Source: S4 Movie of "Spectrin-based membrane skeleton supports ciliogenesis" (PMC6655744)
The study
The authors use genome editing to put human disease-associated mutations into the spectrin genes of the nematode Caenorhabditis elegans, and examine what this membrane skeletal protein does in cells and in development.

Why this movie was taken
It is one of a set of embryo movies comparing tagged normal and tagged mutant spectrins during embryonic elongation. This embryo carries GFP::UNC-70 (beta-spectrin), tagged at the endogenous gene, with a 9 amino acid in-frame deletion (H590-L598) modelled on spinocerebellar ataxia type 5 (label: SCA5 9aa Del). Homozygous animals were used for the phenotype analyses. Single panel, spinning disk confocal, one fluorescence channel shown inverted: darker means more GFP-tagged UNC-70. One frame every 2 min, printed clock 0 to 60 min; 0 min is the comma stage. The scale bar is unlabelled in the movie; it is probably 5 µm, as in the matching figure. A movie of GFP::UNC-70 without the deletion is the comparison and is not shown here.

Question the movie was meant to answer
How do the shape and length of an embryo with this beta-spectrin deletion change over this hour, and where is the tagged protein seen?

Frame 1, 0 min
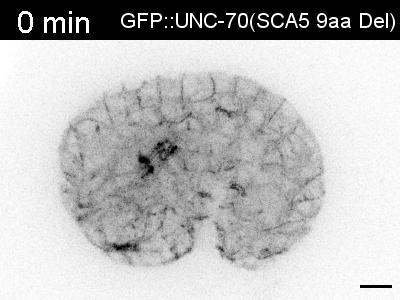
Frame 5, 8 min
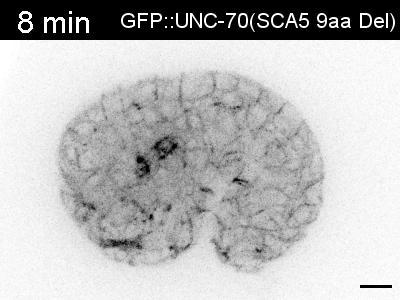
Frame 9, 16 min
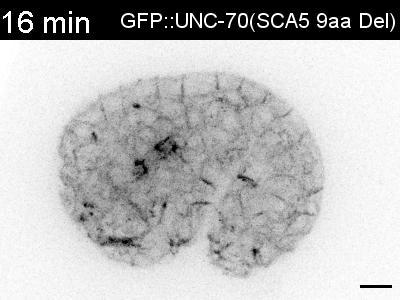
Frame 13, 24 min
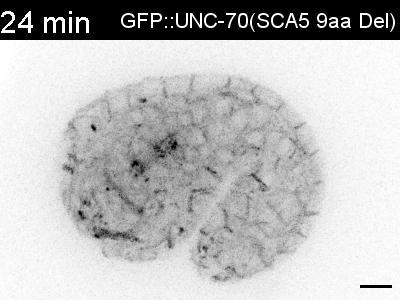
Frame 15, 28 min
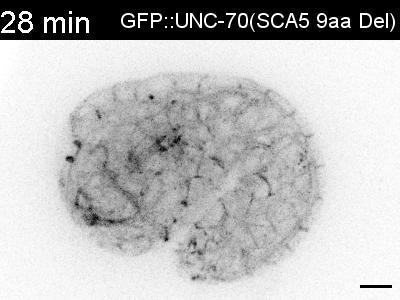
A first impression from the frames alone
Deep UNC-70 clusters are strongest at comma stage, look like two linked rings, and fade within about half an hour. Seen: these are the strongest signals at 0 min. The dorsal one is a beaded ring around a pale centre, its neighbour is a partial ring by 8-12 min, and faint parallel striations bridge the two. Both lose strength between 20 and 36 min while the nose streak and head band strengthen. My notes say nothing in the unmutated embryo is as conspicuous. Inference: they may be a transient rosette or tightly packed junctional membranes of a few cells, perhaps pharyngeal or neuronal precursors, where mutant beta-spectrin is over-retained and then cleared or redistributed. Focal drift explains some of the ring/arc changes but less easily a mostly one-way fading alongside strengthening neighbours.

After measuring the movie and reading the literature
Two transient head spectrin spots, not clearly mutant-specific
Two dark spectrin spots in the head of one mutant worm embryo are real, but the one unmutated embryo available has a possibly matching pair of about the same relative brightness, and the clearest step in the fading happens while the mutant embryo is shifting or rolling under the microscope.

This rests on one mutant and one unmutated UNC-70 embryo, with no z-stack or cell marker. The tests that would name the cells or prove the cause cannot be run.

At the comma stage the embryo with the beta-spectrin deletion shows two dark patches of tagged UNC-70 in its head. They are real: visible in frames 1-13, more than twice the embryo's median signal, and the two strongest peaks in 4 of 4 frames searched without guidance. The dorsal one is a beaded patch with small holes, its neighbour an arc. 'Two linked rings' is generous.

The unmutated embryo has a candidate pair, a beaded patch with a smaller cluster ahead of it, at 2.29 and 2.26 times the median against 2.36 and 2.45. Both pairs draw apart over 20 min, and the control's dorsal patch fades to 1.45 by 30 min. The unguided search ranks them third and fourth of 36, and only one bright pair of 6 to 15 fits the spacing and slope, the same one in 4 of 4 frames. But the window was set after seeing them, two control peaks are brighter, spacing differs, and the front control cluster brightens instead of fading as it meets the amphid bundle. Another unmutated embryo, in S2 Fig B, shows no such pair in its plane. So the match is plausible, not proven. What is clear is that the mutant patches are not unusually bright for UNC-70; they dominate because other landmarks are dimmer.

The mutant fade is not a clean time course. Brightness barely changes for 20 min, then steps down at 22-30 min, just when the view changes: head correlation drops to 0.80-0.85 and the ventral streak shifts 22 px. The streak strengthens only from 30 min, so the neighbours do not rule out a change of plane. Against that as a full account, the control's dorsal patch loses most of its excess before that embryo's own shift. Some true dispersal is likely there.

My best account, about even odds, is ordinary spectrin-rich contacts of packed head cells. Amphid neurons and some temporary partners form a rosette then, and other head sensilla polarise. The amphid alone fits poorly, since another streak resembles its bundle. Mutant-specific retention is unsupported but not excluded.

The paper prints this embryo in Fig 1F, patches visible, but the passages I read do not mention them. Interest is low. Stacks of several embryos per genotype with amphid and deirid markers would decide.

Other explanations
1. Mutant-specific over-retention or aggregation, later cleared: about 20%. For: top 2 peaks in 4 of 4 mutant frames, far above the next; mutant A remains higher than A' at 30 min (2.02 against 1.45); another SCA5 mutation, L253P, gives inclusions in mouse neurons (abstract only). Against: comparable brightness over median in 1 of 1 unmutated embryo. Not excluded.
2. View or focus change explains all of the mutant fade: about 20%. For: timing. Against: small early loss in B; A' fades before the S3 shift. Untestable without z-stacks.
3. The amphid rosettes themselves: about 15%. For: known at comma stage; B and B' move forward; B' joins the amphid bundle. Against: a separate streak already resembles the amphid bundle in the mutant; A hardly moves.
4. Dying cells or a division: below 10%. For: ring shape. Against: multi-beaded, lasting over 20 min. No marker.
5. Compression, bleaching, repeated frames: below 3%. Stable over 13 differing frames, bleaching divided out; blank decoded frames in S1 and S3 excluded.
These overlap and do not sum to 100% with the best explanation.

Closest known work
Nearest: PMC6400498 (Fan et al. 2019, opened): at comma stage amphid neurons form a multicellular rosette whose vertex moves forward over 60-90 min; five other neurons (AIB, AVB, AUA, RIV, URB) join and leave about 40 min later. Same: stage, head, rosette look, transience. Differs: membrane, PAR-6 and phalloidin markers, not spectrin; vertex goes to the nose. Left as new: only that tagged UNC-70 may mark such head-cell clusters.
PMC7900421 (Kunz et al. 2021, passages opened): head sensilla, including anterior deirids, polarise as elongation begins; bottle-shaped cells look like rosettes at their apices. No spectrin in the passages read.
PMC10308243 (passages opened): UNC-70 is basolateral, not apical, in the vulva; argues mildly against a purely apical vertex.
PMC13015698 (abstract only): SCA5 L253P inclusions in mouse Purkinje cells; different mutation and cell.

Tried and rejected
Measurements against my reading: B' does not fade; A' fades before the S3 view change; two S3 peaks outshine the pair and others equal it; S2 Fig B lacks the pair; S1 and S2 movies lack a bright pair. Also done: bleaching, saturation, blank frames. The first tracker drifted onto other fibres, so I used the centroid version, only to 30-40 min. One script failed on array shape, another on a registration option after its main table; registration was redone as limited-range shift-correlation. No report of UNC-70 at head rosettes found in six searches.

